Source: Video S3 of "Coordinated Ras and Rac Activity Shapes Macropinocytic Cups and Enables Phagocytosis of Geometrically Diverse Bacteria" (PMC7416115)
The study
The authors study how the amoeba Dictyostelium discoideum shapes the cup-like protrusions that take up fluid (macropinocytosis) or particles (phagocytosis). They focus on RGBARG, a previously unstudied protein with RCC1, RhoGEF, BAR and RasGAP domains, so it could act on both Rac-type and Ras small GTPases.

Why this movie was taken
It is part of the first description of where RGBARG is found in living cells. The cells lack their own RGBARG gene (RGBARG- mutant, apparently in the Ax2 laboratory strain) and express RGBARG-GFP (green) together with PHcrac fused to a red protein (labelled mCherry in the frames, RFP in the text). PHcrac binds the lipid PIP3, which earlier work used to mark the interior of cups. Single panel: a 3D rendering of live cells inside a red bounding box with axis ticks at 5 and 10 (units not printed, probably µm). 22 frames; the time interval is not stated and no clock is printed.

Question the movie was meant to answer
Where is RGBARG-GFP relative to the PIP3 marker during macropinocytosis, and how does this change over time?

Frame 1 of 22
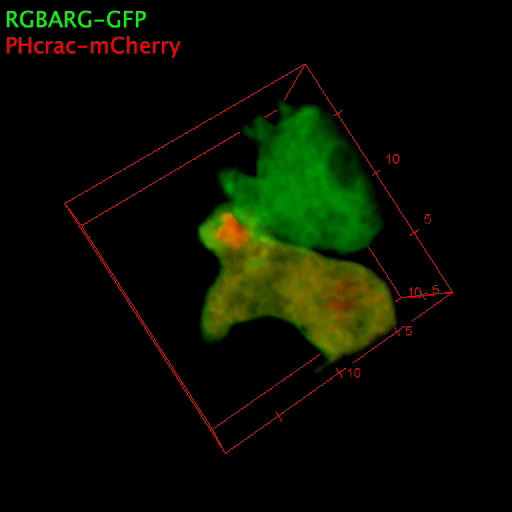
Dictyostelium amoebae feed by macropinocytosis: a patch of plasma membrane rich in active Ras and PIP3 forms the cup interior, and actin, driven largely by Rac and Arp2/3, pushes up a rim that closes over a gulp of medium. In earlier work, Ras and PIP3 filled the cup while the SCAR/WAVE actin activator sat at its edge, so something must keep a static interior apart from a protruding rim. RGBARG could do this, because its RhoGEF domain might activate Rac where its RasGAP domain shuts Ras off. The movie tests whether it sits inside or around the PIP3 patch.

Two cells touch here. The lower one carries both reporters and already has a compact PIP3 domain, shown by concentrated PHcrac, in a blunt protrusion beside its neighbour. RGBARG-GFP looks stronger in the membrane flanking that domain than in the cell body, where both proteins are mostly diffuse, probably a cytosolic pool. This suggests an early cup, although a single view cannot show whether it is open. The upper cell has RGBARG-GFP but little detectable PHcrac, so its small projections cannot be matched to PIP3; the dark hollow in it is probably a vacuole.

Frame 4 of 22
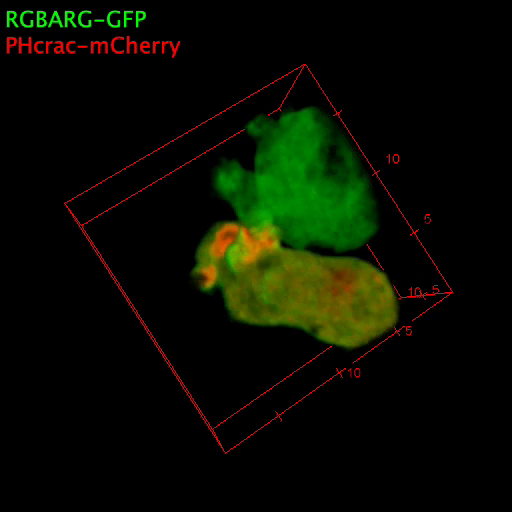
The doubly labelled cell is now turning its single PIP3 patch into an open cup and raising more PIP3 domains beside it. PHcrac, first a solid clump, now curves around a darker hollow, which supports the early-cup reading. A ruffle pushing out against the neighbour has gained PHcrac, and a small protrusion on the other flank has gained a PHcrac-lined hollow, probably a second small cup. A PHcrac-rich bridge joined the first domain to the ruffle while the ruffle filled, so that domain probably spread or split from the first; in earlier work most new cups began by splitting (PMC5154761). The origin of the flank domain is unclear.

RGBARG-GFP forms a bright crescent between the main cup and the new ruffle, where PHcrac is weak. That fits enrichment at a cup rim, where its RasGAP activity could keep neighbouring Ras/PIP3 domains apart while its RhoGEF activity promotes protrusion, but this movie shows only location. The ruffle was rich in RGBARG before PHcrac became strong there, so the protein may arrive early, though overlapping membranes could mislead. The cell has also withdrawn the pseudopod opposite its neighbour, probably shifting actin toward the cups.

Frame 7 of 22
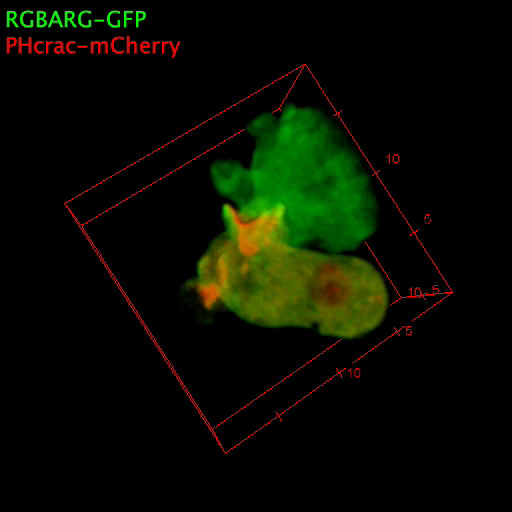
The ruffle against the neighbour has developed into a cup, now seen nearly in profile, and it gives the clearest answer so far to where RGBARG sits. PHcrac lines its concave inner face and base, while RGBARG-GFP is strongest at the two raised tips and along their outer edges. The tips rose as PHcrac consolidated between them, so RGBARG stays with the advancing rim. Its RhoGEF domain could support Rac-driven actin there while its RasGAP domain limits the spread of active Ras, though location alone cannot prove either.

The cell is meanwhile rearranging the first cup instead of simply losing it. Its outer wall lost most of its PHcrac, but the facing wall on the cell-body side, which had carried the RGBARG crescent, roughly doubled its PHcrac as its RGBARG weakened. An elongated hollow now lies between the two walls. PIP3 can therefore take over membrane that was RGBARG-rich and PIP3-poor, unless the rendering has brought a different layer into view. The small flank protrusion keeps PHcrac at its base but has spread a faint, thin sheet beyond it. In the cell body, a rounded zone excludes RGBARG-GFP yet retains PHcrac, probably the nucleus, which the smaller reporter may enter.

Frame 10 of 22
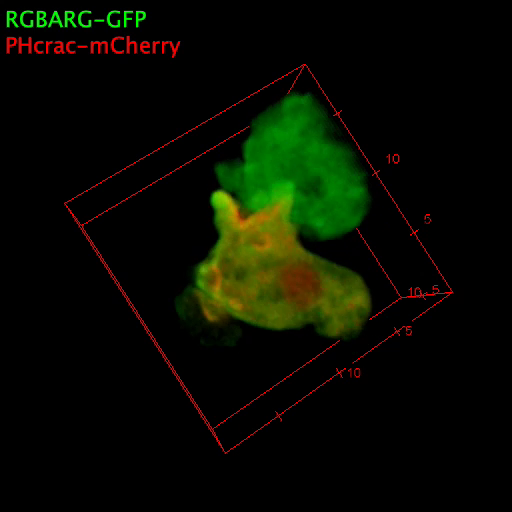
The cell keeps building the cup against its neighbour and keeps its two protein zones apart as the cup grows. The rim has grown into two longer, thicker arms with RGBARG-GFP concentrated in their ends, while PHcrac lines the V-shaped inner face and weakens toward the tips without vanishing there. The arm clear of the neighbour is the better evidence, since the other overlaps the neighbour's own GFP. RGBARG thus travels with the rim, as expected if it supports Rac-driven extension there while limiting Ras, though neither activity is measured.

The solid PHcrac mass at the base has dispersed, and a small PHcrac-outlined hollow appears beneath the cup without clear RGBARG enrichment. It may be a forming macropinosome or a fold of the cup floor. On the flank, the first cup persists and is getting shorter: PHcrac still marks its wall on the cell-body side, and RGBARG sits along its outer edge. The adjacent protrusion has lost its solid PHcrac mass and keeps only a thin strip along one edge. The body narrows behind the cup as the probable nucleus moves toward it.

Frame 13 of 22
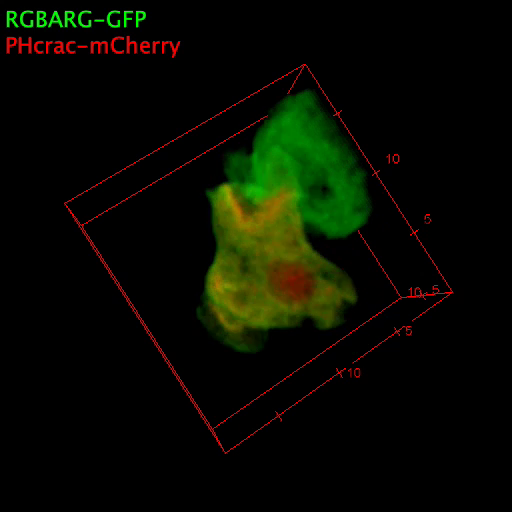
The cell is moving more of its body into the cup, which stays open: the walls have thickened into one broad collar, while the rear lobe behind the probable nucleus has shrunk to a ragged point. Contraction of the rear, probably by myosin II, could supply this material.

PHcrac still lines the V-shaped inner face but now reaches almost to the free tip, where the bright RGBARG-GFP knob has dispersed into a flatter, weaker edge. Rim enrichment therefore varies as the cup changes shape, and part of the earlier brightness may reflect the knob's thickness. A RGBARG-rich sheet now rises beyond the other arm. It carries faint PHcrac, which the neighbour lacks entirely, so at least part of it is this cell's own advancing far rim. A second RGBARG-rich spot with very little PHcrac lies between the arms and is probably another part of the lip, although the neighbour's GFP overlaps it.

The smaller PIP3 domains are fading. The hollow beneath the cup shrank and vanished as the floor of the V deepened toward it, so it may have closed, collapsed or been part of that floor. The flank hollow condensed to a spot, then dimmed, consistent with closure or collapse followed by PIP3 loss. The strip of PHcrac on the adjacent protrusion also weakened.

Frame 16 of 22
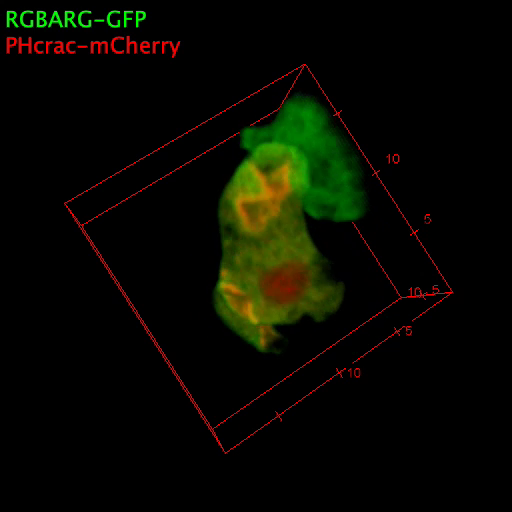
The cell is now closing off the lower part of its cup while the upper part stays open. The RGBARG-rich spot between the arms gained PHcrac and swelled with the free lip into a lobe that bulged inward, rich in RGBARG-GFP and edged with PHcrac on its cup-facing side, until it met the opposite wall. Below this junction PHcrac outlines a nearly complete pocket, probably a nascent macropinosome, although this view cannot show whether its membrane has sealed. Above it, PHcrac lines a smaller V. In earlier work Scar/WAVE stayed at closing lips and actin growth there was proposed to turn inward (PMC7614961); actin is not labelled here.

RGBARG-GFP also marks the arch around the remaining opening. The arch stays continuous with this cell as the neighbour draws back, and its PHcrac has risen, confirming it as the cup's far rim. RGBARG thus remains mainly around the PIP3 domain during partial closure, with only a weak lining on the pocket's outward wall.

PHcrac has strengthened again along the flank, outlining an elongated hollow with RGBARG outside it, probably a renewed cup close to where the earlier one dimmed.

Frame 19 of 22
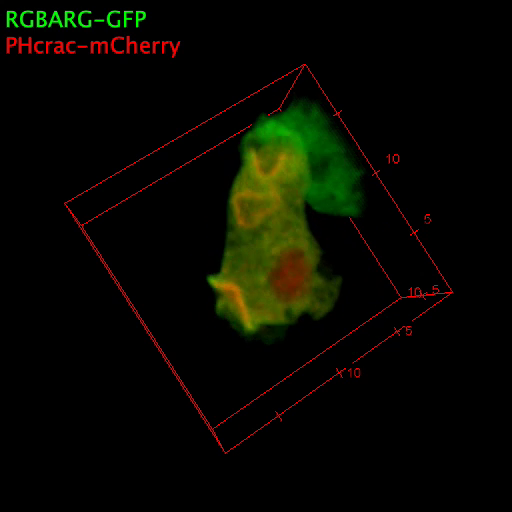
The cell has now drawn the lower pocket apart from the open cup, but probably has not yet freed it. Cytoplasm came to lie between the two where their walls had met, and PHcrac traces a nearly complete ring around the pocket. A thin PHcrac-positive strand still runs from the ring to the base of the open cup. In earlier work new macropinosomes often stayed attached by such PIP3-marked tethers before their release (PMC7614961), so this is probably a narrow membrane neck, although a fold seen edge-on is possible.

The ring's PHcrac dropped soon after the walls met, the open cup's fell less, and the flank patch stayed bright, so bleaching alone is unlikely. PIP3 on the pocket is probably starting to be broken down, as happens on new macropinosomes. RGBARG-GFP weakly lined part of the pocket as the walls separated and has now faded almost to the level of the surrounding cytoplasm, so it seems to leave this membrane around closure.

The remaining cup keeps a PHcrac-lined base, and beyond it a RGBARG-rich sheet has spread with little PHcrac. It is probably the extending rim, although the neighbour's GFP overlaps it. On the flank, the elongated hollow has opened into a shallow concave PIP3 patch with RGBARG at its pointed ends, repeating the rim pattern, while the protrusion beside it has largely withdrawn and lost its PHcrac.

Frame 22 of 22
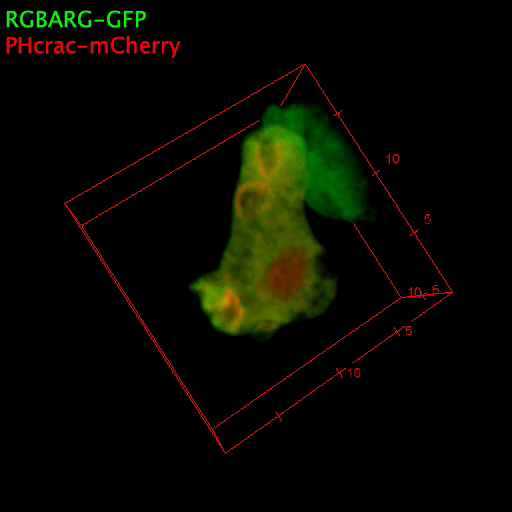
The cell has now probably completed one gulp: the lower pocket has relaxed from an angular shape into a rounder, more compact compartment against the side of the cell, as expected if it is sealed and no longer held by the cup walls. The strand above it can no longer be picked out, but the base of the open cup now lies almost against the pocket, so a short neck could be hidden. PHcrac has become uneven on the ring, staying brightest on the outward side and the side facing the open cup and weakening toward the cell interior. RGBARG-GFP still shows no enrichment there.

The remaining cup narrows as its PHcrac-lined walls draw together, while the RGBARG-rich sheet beyond it has drawn in to a rounded hood with more PHcrac than before. It may be closing, but its opening still seems unsealed.

On the flank, a lobe rich in RGBARG-GFP swelled from the patch's outer edge, gained PHcrac and folded over it, leaving a small PHcrac-outlined hollow with RGBARG strong in the lobe and tip outside it. This resembles the way the larger cup folded its lip inward. The cups thus repeat one pattern, PIP3 inside and RGBARG mainly around the rim, supporting a role in separating the two zones without demonstrating it.

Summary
*Dictyostelium* drinks by holding a PIP3-rich membrane patch inside a cup while actin pushes up a rim around it. One doubly labelled cell did this over 22 frames (interval not stated). It began with a compact PIP3 domain beside RGBARG-rich membrane (frame 1), then opened a cup and raised further PIP3 domains, one of them linked to the first by a PHcrac bridge (frames 3 and 4). By frame 7 a ruffle against the neighbour had become a cup, with PHcrac lining its inside and RGBARG-GFP at its raised tips. The rim lengthened to frame 10, and the cell moved more of its body into the cup as its rear shrank (frame 13). A RGBARG-rich lobe of the lip folded inward and met the opposite wall by frame 16, leaving a lower PHcrac-lined pocket. The pocket drew away but was still joined to the cup by a thin PHcrac strand at frame 19, and had rounded by frame 22, probably as a macropinosome. The upper cup narrowed but was not clearly sealed. The first cup shifted to the flank, condensed, dimmed, and was followed by a renewed cup nearby. RGBARG probably helps separate a Ras/PIP3 interior from a protruding rim, but neither its RasGAP nor its RhoGEF activity was measured. In earlier work active Rac filled the whole patch and only SCAR/WAVE was confined to the edge (PMC5154761), so rim-localised RGBARG need not mean rim-localised Rac.

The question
The movie answers this partly. RGBARG-GFP is enriched mainly around the PIP3 domain, at the cup's rim and outer edges, while PHcrac lines the interior. Frames 7 and 10 show this best, and the flank cups at frames 19 and 22 repeat it. RGBARG borders the PIP3 domain from frame 1, follows the rising rim, becomes less sharply concentrated at frame 13, and surrounds the remaining opening at frame 16. It can come first: the ruffle (frame 2), the wall between the first two cups (frames 4 to 7) and the infolding lip (frames 13 and 14) were RGBARG-rich before PHcrac rose there. It weakly lines the pocket around closure (frames 16 to 18) and then fades, while PHcrac persists (frames 19 to 22). A companion movie of RGBARG-GFP alone, with 5 s frames, likewise shows newly enclosed vacuoles briefly outlined and then losing the outline. The separation is not absolute, since the signals overlap and both proteins have diffuse pools. One cell, the neighbour's GFP and unknown timing limit the answer on dynamics.

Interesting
1. The cell seems to split one cup, closing its lower part while the upper part stays open (frames 16 to 22). Earlier work describes closure at the base that leaves much of the PIP3 domain for further gulps, and lobed cups that release several macropinosomes (PMC7614961). Here an infolding lip lobe made the division, so a lobed cup fits better. Confidence is moderate, because a strand still joined the two at frame 19 and a hidden neck is possible later. Adding fluid dextran, then washing or quenching it, would test sealing.

2. The PIP3 domain on the flank dims, then strengthens at nearly the same place (frames 10 to 16). Leftover active Ras or actin might favour reuse of a site, although new domains could arise there by chance. Confidence is low. Faster volumetric imaging of PHcrac with an active-Ras reporter, compared with randomised positions, would test this.

3. The separated pocket keeps PHcrac longest on its outward side and the side facing the open cup (frame 22). PIP3 breakdown could be uneven, or the pocket could be tilted, touching other membrane or still fed through a neck. Confidence is low. Imaging PHcrac with a PI(3,4)P2 reporter and a uniform membrane marker in sealed macropinosomes would distinguish these.

